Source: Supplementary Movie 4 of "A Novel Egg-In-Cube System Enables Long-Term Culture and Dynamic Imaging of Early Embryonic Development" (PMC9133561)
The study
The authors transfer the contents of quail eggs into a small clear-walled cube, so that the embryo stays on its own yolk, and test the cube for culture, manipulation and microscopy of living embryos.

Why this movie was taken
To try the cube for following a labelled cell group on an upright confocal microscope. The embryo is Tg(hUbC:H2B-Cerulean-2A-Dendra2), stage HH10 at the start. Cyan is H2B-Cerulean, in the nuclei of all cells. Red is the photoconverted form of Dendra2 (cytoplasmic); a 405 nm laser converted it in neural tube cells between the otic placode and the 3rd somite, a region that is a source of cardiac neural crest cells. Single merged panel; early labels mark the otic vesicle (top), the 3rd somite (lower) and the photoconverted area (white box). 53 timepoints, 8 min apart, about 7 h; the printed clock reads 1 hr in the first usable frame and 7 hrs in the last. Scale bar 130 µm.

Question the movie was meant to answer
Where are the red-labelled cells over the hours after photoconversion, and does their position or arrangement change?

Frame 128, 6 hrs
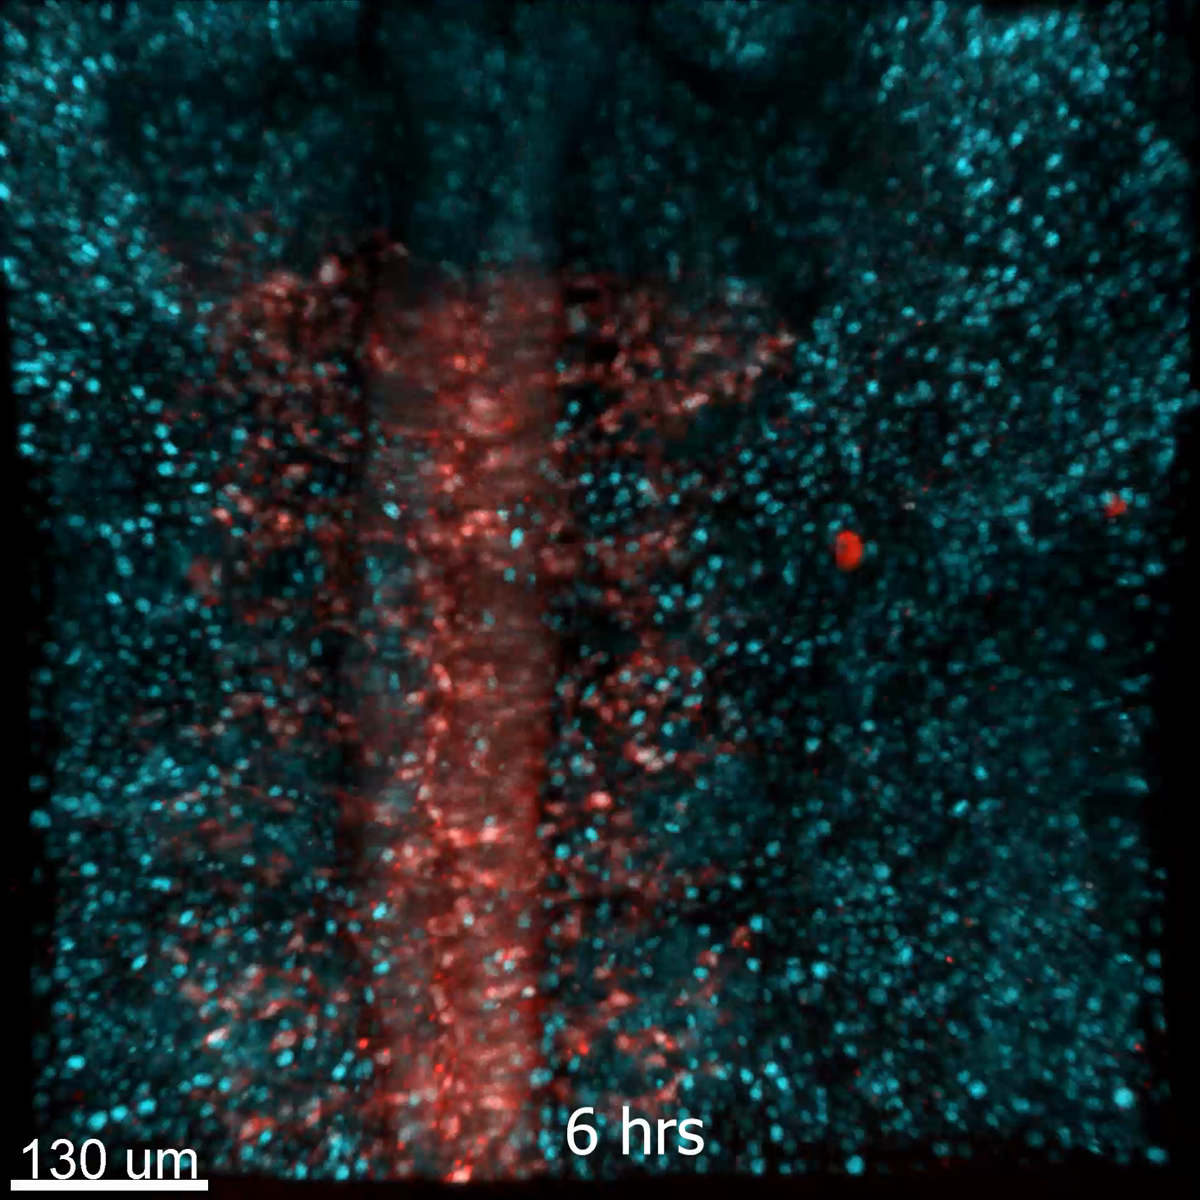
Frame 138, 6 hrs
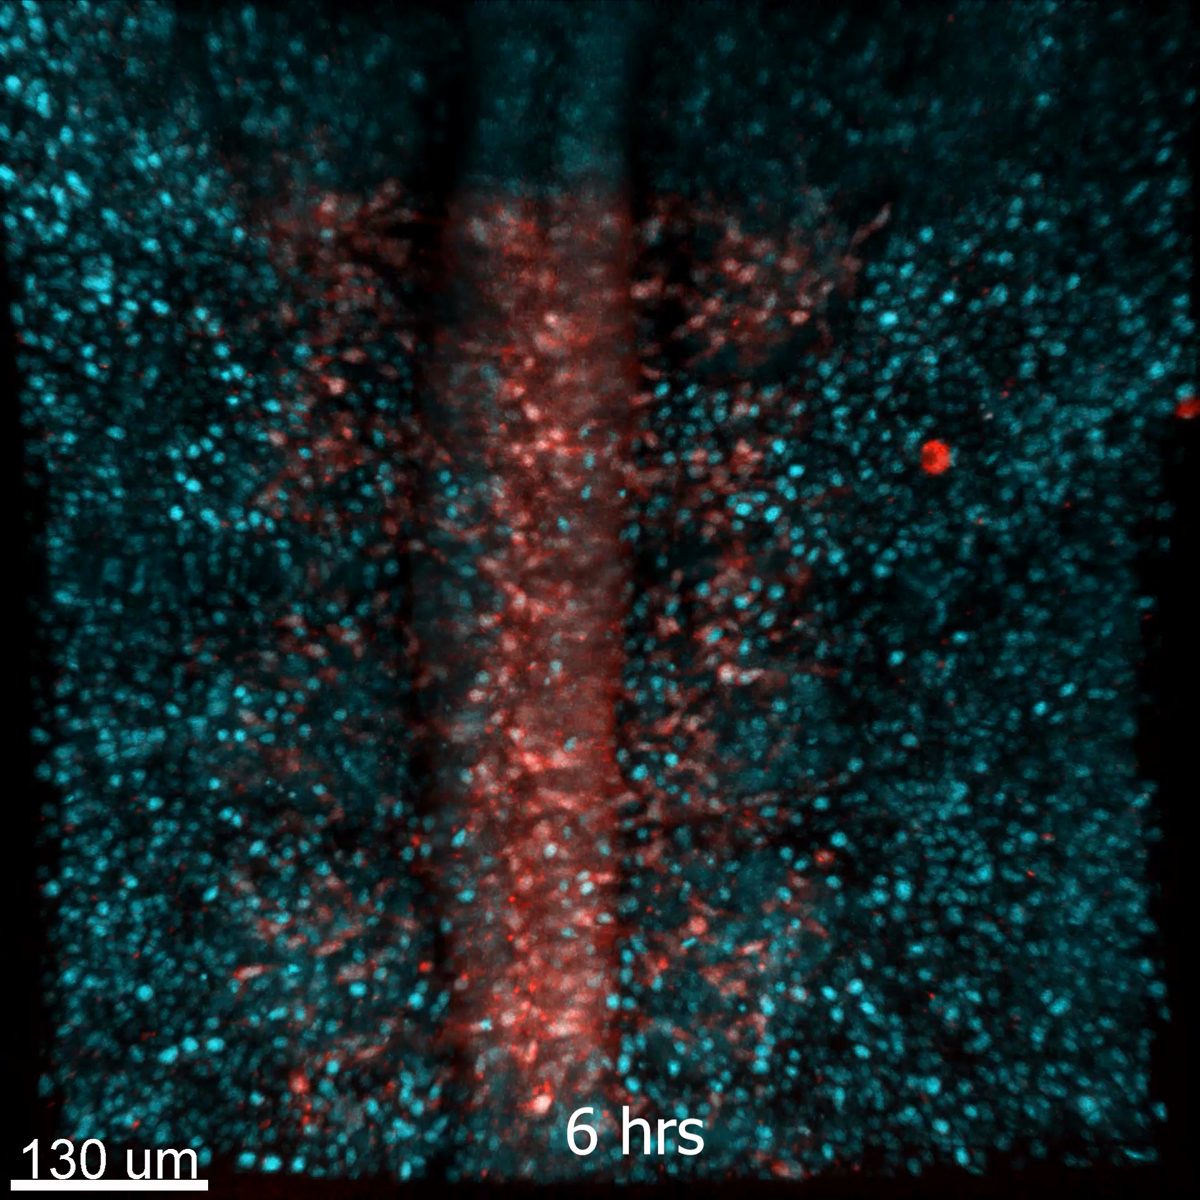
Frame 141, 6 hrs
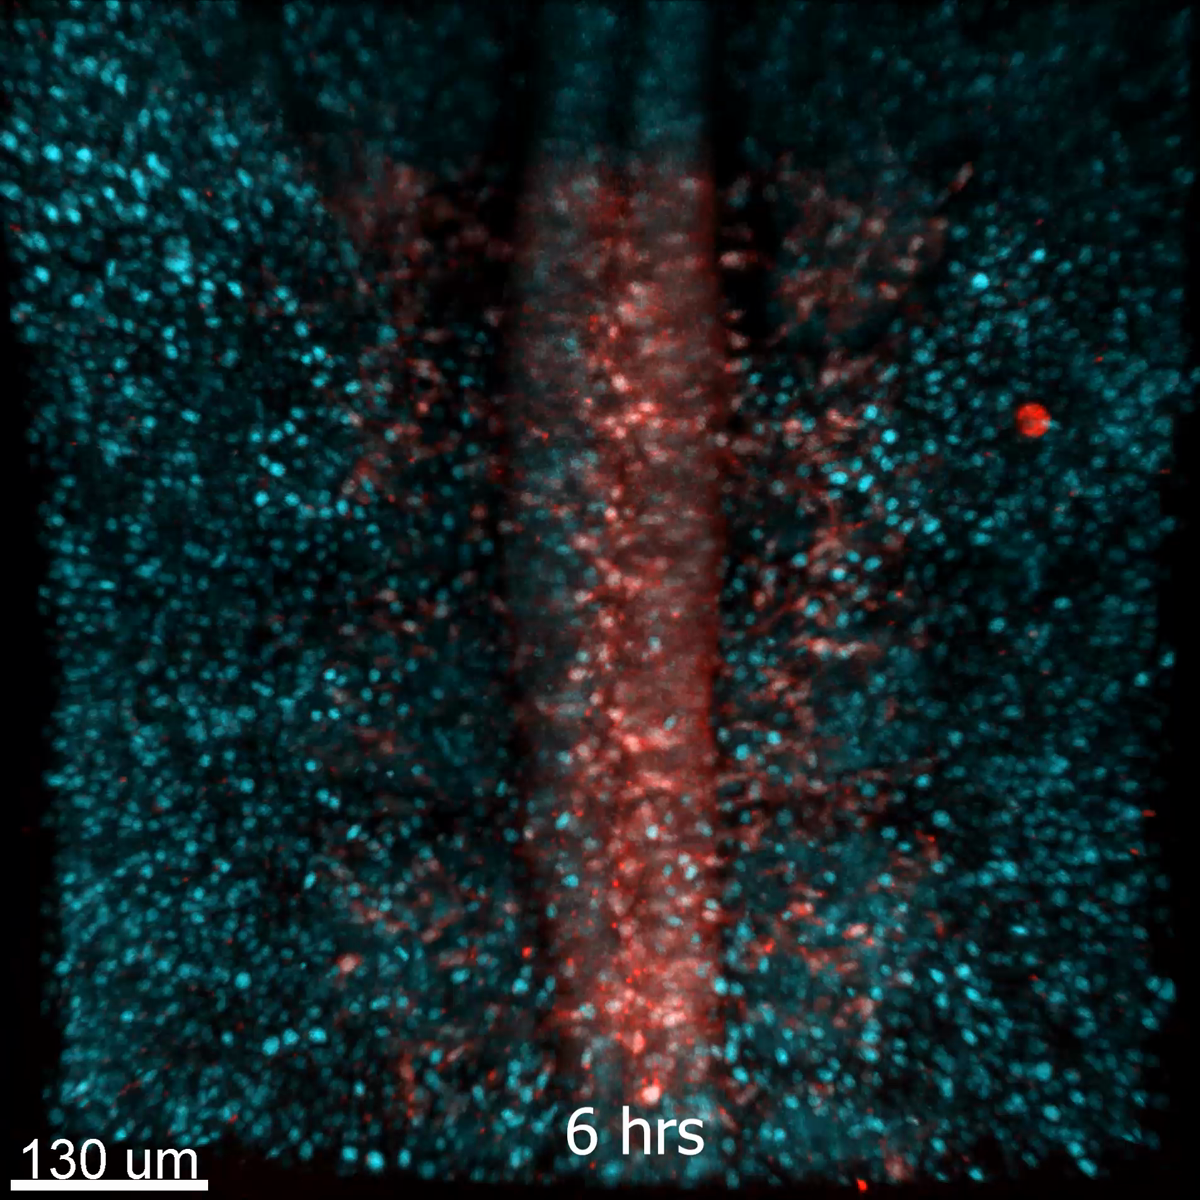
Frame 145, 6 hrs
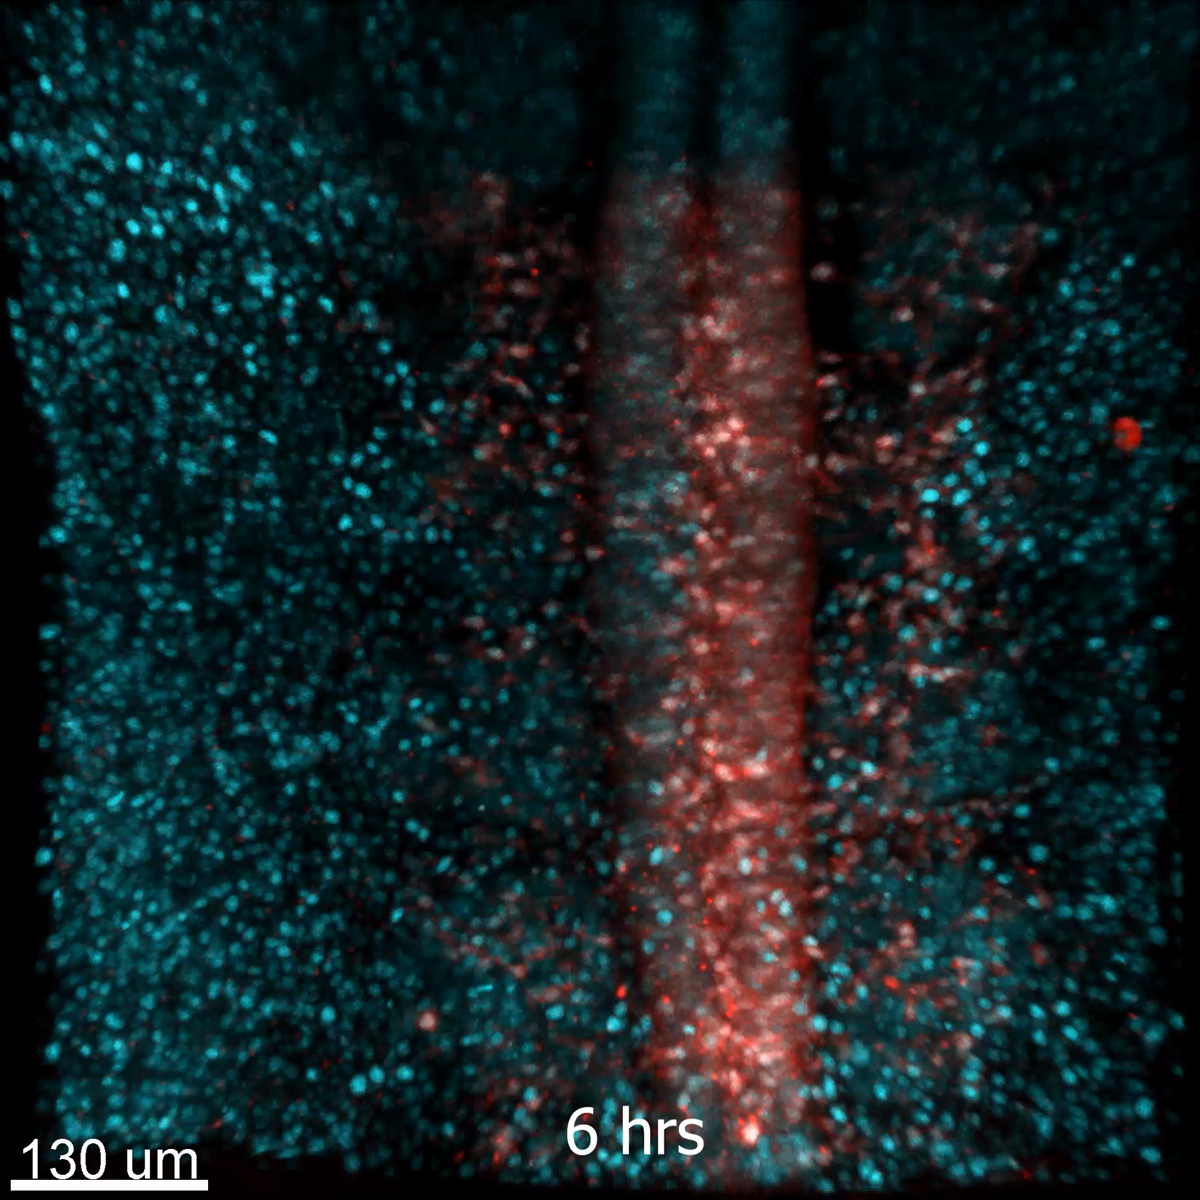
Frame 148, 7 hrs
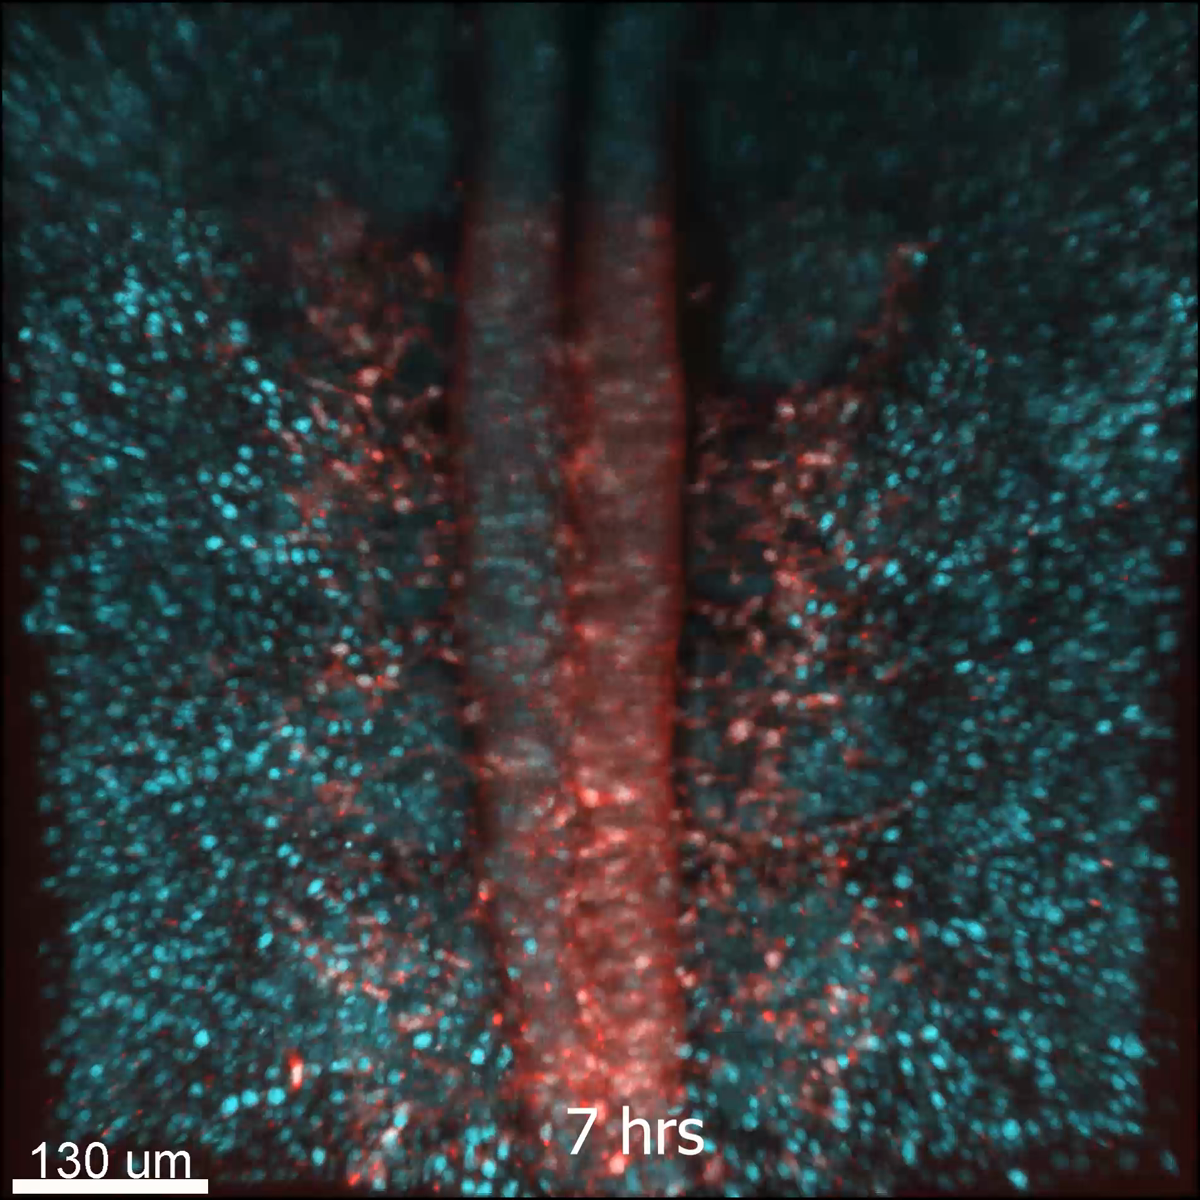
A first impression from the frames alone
Leading crest cells turn rostrally along the lateral side of the probable otic vesicle. Seen: the labelled wedge ends in a thin tip that lies progressively nearer the rostral limit of the label, and in the deeper late views it follows the oval's lateral edge. Its distance from the tube stays near 165-170 µm. Known: postotic crest generally moves laterally and ventrally toward the caudal arches, and crest skirting the caudal margin of the vesicle has been described. Inference: the rostral component on the lateral side is less expected. Cells may be crawling along the vesicle's surface, or the vesicle and ectoderm may be moving caudally past them. Depth changes account for part of the apparent advance.

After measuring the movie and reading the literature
Crest cells edge past the developing ear
In one quail embryo, labelled neural crest cells lie over and around the back and outer side of what is probably the developing ear; one of eleven tracked cells moved about 13-24 µm forward along it, the rest did not, and much of the later apparent forward turn comes from the changing depth of view.

First, what could not be tested: the finding needs cells tracked in 3D against the vesicle at fixed depth, and only projections exist.

Neural crest leaves the hindbrain in streams, and postotic cells are known to pass behind the ear rudiment toward the third arch. The first reader saw leading cells turn rostrally along its outer side. The arrangement is real; a turn of the stream is not shown.

The oval lies beside the tube just caudal to the rostral limit of label, where Figure 4A marks the otic placode, with somite-like blobs caudal to it. I take it as otic at about 80%, by inference. In shallow views (121-138) red cells cover it; in deep views (148-151, 171-175) they form only a rim on its caudal-lateral edge. The simplest reading, inferred, is a sheet of crest cut at different depths.

I registered frames to the tube edge and the label limit. In 128-138, with a flat depth proxy, the automatic tracker completed 11 of 26 right-side cells. One of 11 moved 20 px or more rostrally; the median moved 6 px, like the tissue. On the left it was 0 of 12. For the one moving cell the hand and automatic tracks differ at the last frame, so its net advance over oval and stream is 13-24 µm. In 151-168, 0 of 8 completed cells moved 10 px rostrally; all drifted 2-11 px caudally.

Against this reading, in 168-175 two tip cells shift 10-12 px rostrally and the oval's edge goes from 182 to 192 px, so the tip gains 7-13 µm on it. Depth falls sharply in those frames, and I cannot separate the two. A labelled cell about 10 µm beyond the label limit at 158-165 also keeps a small real crossing possible.

The source paper describes lateral migration and states that imaging was refocused and files joined. Figure 4 and Supplementary Figure 4 measure lateral distance and number only. The two other movies I opened do not show this tissue.

A few cells entering the region lateral to the otic vesicle is already described: a modelling paper, citing chick time-lapse, reports exchange between the r4 and r6 streams over 50-100 µm, and stage 12-14 chick crest curls round the vesicle's caudal margin. What is left is one cell on one side of one quail embryo. Its cause is untested. Low interest.

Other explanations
1. A sustained rostral turn by several leading cells: for, 1 of 11 tracks, the cell beyond the label limit at 158-165, and B/C in 168-175; against, 0 of 8 tracks in 151-168. 17%.
2. Vesicle or ectoderm sliding caudally past stationary crest: for, oval edge 182 to 192 at 175; against, edge 177-182 throughout 148-171 and tissue moving slightly rostrally in 128-145. 6%.
3. Pure depth or rendering artefact, no cell motion: for, the hand and automatic tracks disagree at 138, so a second cell may have come into view; against, the automatic track alone moves 27 px with flat depth. 12%.
(These share 100% with the best explanation.) Separate: the oval is a somite or other mesoderm, about 20%; for, texture, crest lying over it, left-right stagger. The measurements would stand but the otic wording would not.

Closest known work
Nearest: PMC12862124 (opened, a check, passages only): citing chick time-lapse, a small number of crest cells of the r4 and r6 streams invade the region lateral to the otic vesicle and are exchanged over 50-100 µm. Same: a few leading cells, lateral to the vesicle. Differs: chick; here quail on yolk, one cell, 13-24 µm, no meeting with the r4 stream seen. Left as new: nothing beyond one quail example. I did not open the primary study it cites.
PMC2405773 (opened): stage 12-14 chick EphA4/EphB1 signal curls round the caudal margin of the otic vesicle into arch 3; fixed tissue, caudal not lateral.
PMC5159958 (opened): quail r6 crest moving distally caudal to the vesicle; no rostral turn in the passages read.
PMC7994390 (opened): cardiac crest from mid-otic to somite 3, stochastic individual movement; chick slices.

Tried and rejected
Automatic most-rostral-spot tip and first oval-edge finder: missed the tip in 131-138; edge jumped 176-226; the edge was remeasured in a check. Phase correlation across seams and for 118>121: rejected (display changes; label-limit error about 22 px). One time series over all frames: rejected because depth and rendering change. Searches did not return the primary r4-r6 exchange paper.

